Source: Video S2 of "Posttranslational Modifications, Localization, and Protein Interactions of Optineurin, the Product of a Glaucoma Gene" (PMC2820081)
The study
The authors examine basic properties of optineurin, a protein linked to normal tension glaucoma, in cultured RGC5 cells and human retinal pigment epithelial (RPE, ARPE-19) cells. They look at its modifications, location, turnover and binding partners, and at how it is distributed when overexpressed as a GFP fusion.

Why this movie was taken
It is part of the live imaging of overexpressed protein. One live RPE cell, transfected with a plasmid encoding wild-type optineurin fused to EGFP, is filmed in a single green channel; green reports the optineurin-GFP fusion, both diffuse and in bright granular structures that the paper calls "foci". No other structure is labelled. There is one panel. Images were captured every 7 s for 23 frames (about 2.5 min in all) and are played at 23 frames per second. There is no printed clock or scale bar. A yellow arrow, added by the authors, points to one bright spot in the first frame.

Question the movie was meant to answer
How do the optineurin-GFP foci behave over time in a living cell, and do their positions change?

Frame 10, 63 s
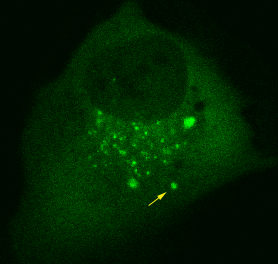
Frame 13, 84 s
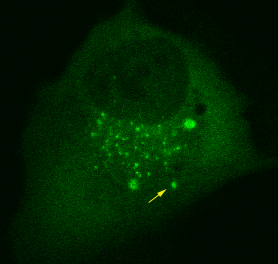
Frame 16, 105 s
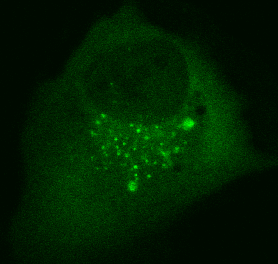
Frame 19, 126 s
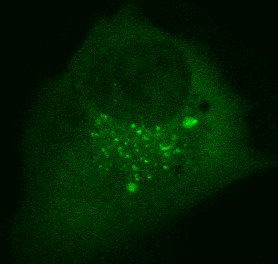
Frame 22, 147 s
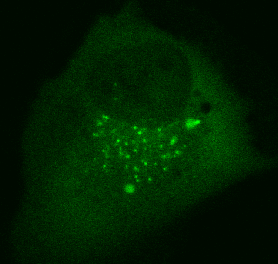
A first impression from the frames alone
One optineurin body switches abruptly from passive drift to a directed inward run, leaving its site empty. Seen: for about 77 s the arrowed body drifts with its surroundings. It turns back at 84 s, has an inward tail at 91 s, is replaced by a faint strand at 98 s, and by 112 s a curved strand lies deep in the cluster. No other focus in the movie does this. Established: optineurin binds Rab8, myosin VI and huntingtin, and optineurin vesicles can travel toward the nucleus. Inference: an inward motor, probably dynein, engaged a structure that had been tethered. Loss of the spot would therefore be relocation, not dissolution. Identity across the 7 s gaps is inferred, and dispersal of one object with appearance of another is not fully excluded.

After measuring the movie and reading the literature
Optineurin body stretches, runs inward, then rounds up
In one event in one cell, a round optineurin-GFP body that had only drifted for over a minute stretched into a thin strand, left its place and, almost certainly as the same object, moved into the main cluster of foci within about 35 seconds and became compact again there.

This is one event in one cell, and its cause is untested: no microtubule or motor is labelled, and the second movie (one RGC5 cell) shows no other case.

Optineurin binds Rab8, myosin VI and huntingtin, and when overexpressed gathers in bright foci beside the nucleus. The first reader saw an outlying body stop drifting and run into the cluster.

The pixels bear out the sequence. After alignment on the cluster, the body hardly moves for twelve frames, with steps of 0.3 to 2.4 px per 7 s. It then moves inward by 2.7, 3.7, 7.8, 19.6 and 14.6 px per frame. It grows a tail toward the cluster and becomes a thin strand. An elongated object is then seen in the cluster, and it is compact by frames 22-23. The old site is empty from frame 16.

The reader's main doubt was identity. Up to frame 15 continuity is direct: successive shapes overlap, and wide masks hold about 4.1 to 4.8 thousand units of fluorescence, with little mask bias. Frame 16 is the weak link. Its sum runs from 1544 to 5296 depending on the mask, the whole-box total falls, and the object is dimmer again in frames 20-23. Change of height is a possible cause that I could not test. What still favours one object is timing, path and rarity: the largest new signal in frames 4-12 is 282 units, against 2735 at frame 17. I put relocation of one object at 0.9. Blur alone is unlikely, because the trailing end in frame 15 lies behind the leading end of frame 14.

Inward direction, dispersal of foci by nocodazole in Figure 4, and earlier inward optineurin vesicles favour a microtubule minus-end motor, probably dynein. Nothing shows a tether: a body without an engaged motor would sit as quietly. Whether the strand is a membrane tubule or a stretched soft assembly cannot be decided in one channel.

The run itself is not new. The authors' arrow marks this body, and their text and caption report long-distance movement and propose microtubules. Figures 3, 4, 6 and 7 show static foci only. The nearest paper, PMC2826298, reports inward GFP-optineurin vesicles and tubular Rab8 structures. Rab10 bodies in macrophages turn into tubules and run inward.

What is left is a round optineurin body turning into a strand, and probably back, once. That is a modest addition. Faster imaging in several planes, with labelled microtubules and Rab8 or transferrin receptor, would settle what the strand is.

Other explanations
1. Dispersal of one object and coincidental appearance of another, in frames 15-17. For: the 19.6 px jump into frame 16, a mask-dependent frame-16 sum, and a whole-box total that falls. Against: continuous change of shape to frame 15, and no comparable appearance in frames 4-12. Likelihood 0.07.

2. Motion blur or scan smear of a round vesicle. For: the exposure was not found, and frame 16 is faint and broad. Against: the trailing end is at y176 in frame 15 although the leading end had reached y168 in frame 14, so an 8-px body moving only inward cannot make both images; the object is still elongated in frames 17-20. Likelihood 0.08 as the whole explanation; it may add to frame 16.

3. Focus change or cell drift. Against: a neighbour keeps its brightness and motion remains after registration. Likelihood 0.02 for the run. Height changes may explain the falls in mass at frame 16 and frames 20-23; untested.

4. Nature of the object: Rab8-type membrane tubule or soft condensate. Foci colocalise with Rab8 and TfR (Fig 6) and Rab8 forms tubules; optineurin foci exchange in FRAP. One channel cannot decide; I lean to membrane (0.6).

5. Actin/myosin VI pull. Possible; a long inward run into the perinuclear cluster suits it less. Likelihood 0.15.

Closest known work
PMC2826298 (opened), the nearest: GFP-optineurin in HeLa; many vesicles move inward from the periphery to the nucleus/Golgi, mean 3.9 um/min, with pauses and perinuclear fusion; Rab8 forms mostly elongated tubular structures; FRAP half-time 1.7 s for wild type. Same: inward optineurin transport. Differs: a round optineurin body turning into a strand is not described in the passages read. That shape change is all that is left as new.

PMC2820081 (source, read in passages): reports and arrows this movement; no strand described in the passages read.

PMC8203412 (opened): Rab10-positive premacropinosomes in macrophages become tubules that move inward along microtubules, disturbed by nocodazole. Same: body-to-tubule conversion with inward run. Differs: protein, cell and organelle.

PMC5962687 (review, opened): optineurin with TBC1D17 regulates Rab8-dependent endosomal tubules.

PMC13042857 (opened): optineurin filaments and condensates; foci recover about 80% in FRAP in cells; no stretching run in the passages read.

PMC7328155 (opened): foci are clusters of small ATG9A vesicles (abstract); no live run in the passages read.

PMC3967732 and PMC2902519 (opened by keyword): no live strand found.

PMC8113518 (not opened; abstract): JRAB/MICAL-L2 phase separation starts Rab8A recycling tubules.

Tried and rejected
My first claim, that fluorescence is conserved through frame 16, came from one mask setting. With seven settings frame 16 ranges from 1544 to 5296 and the whole-box total falls, so the claim is now limited to frame 15. Applying the largest-object rule to earlier frames gave 297-1193 in frames 6-12 but 1065-5437 in frames 1-5, where the reference is out of date, so that rule is only useful near frames 6-16. Simple spot tracking lost the body after frame 15 and jumped to a cluster focus; those rows of a check were discarded. Box sums without background subtraction could not test mass. A shape filter for elongated objects flagged chains of foci throughout, so 'no other focus does this' is supported only by the new-object test for frames 4-12. The bright right-hand body also changes shape in later frames, so deformation may not be unique to the arrowed body. No speed in micrometres is given: no scale bar.

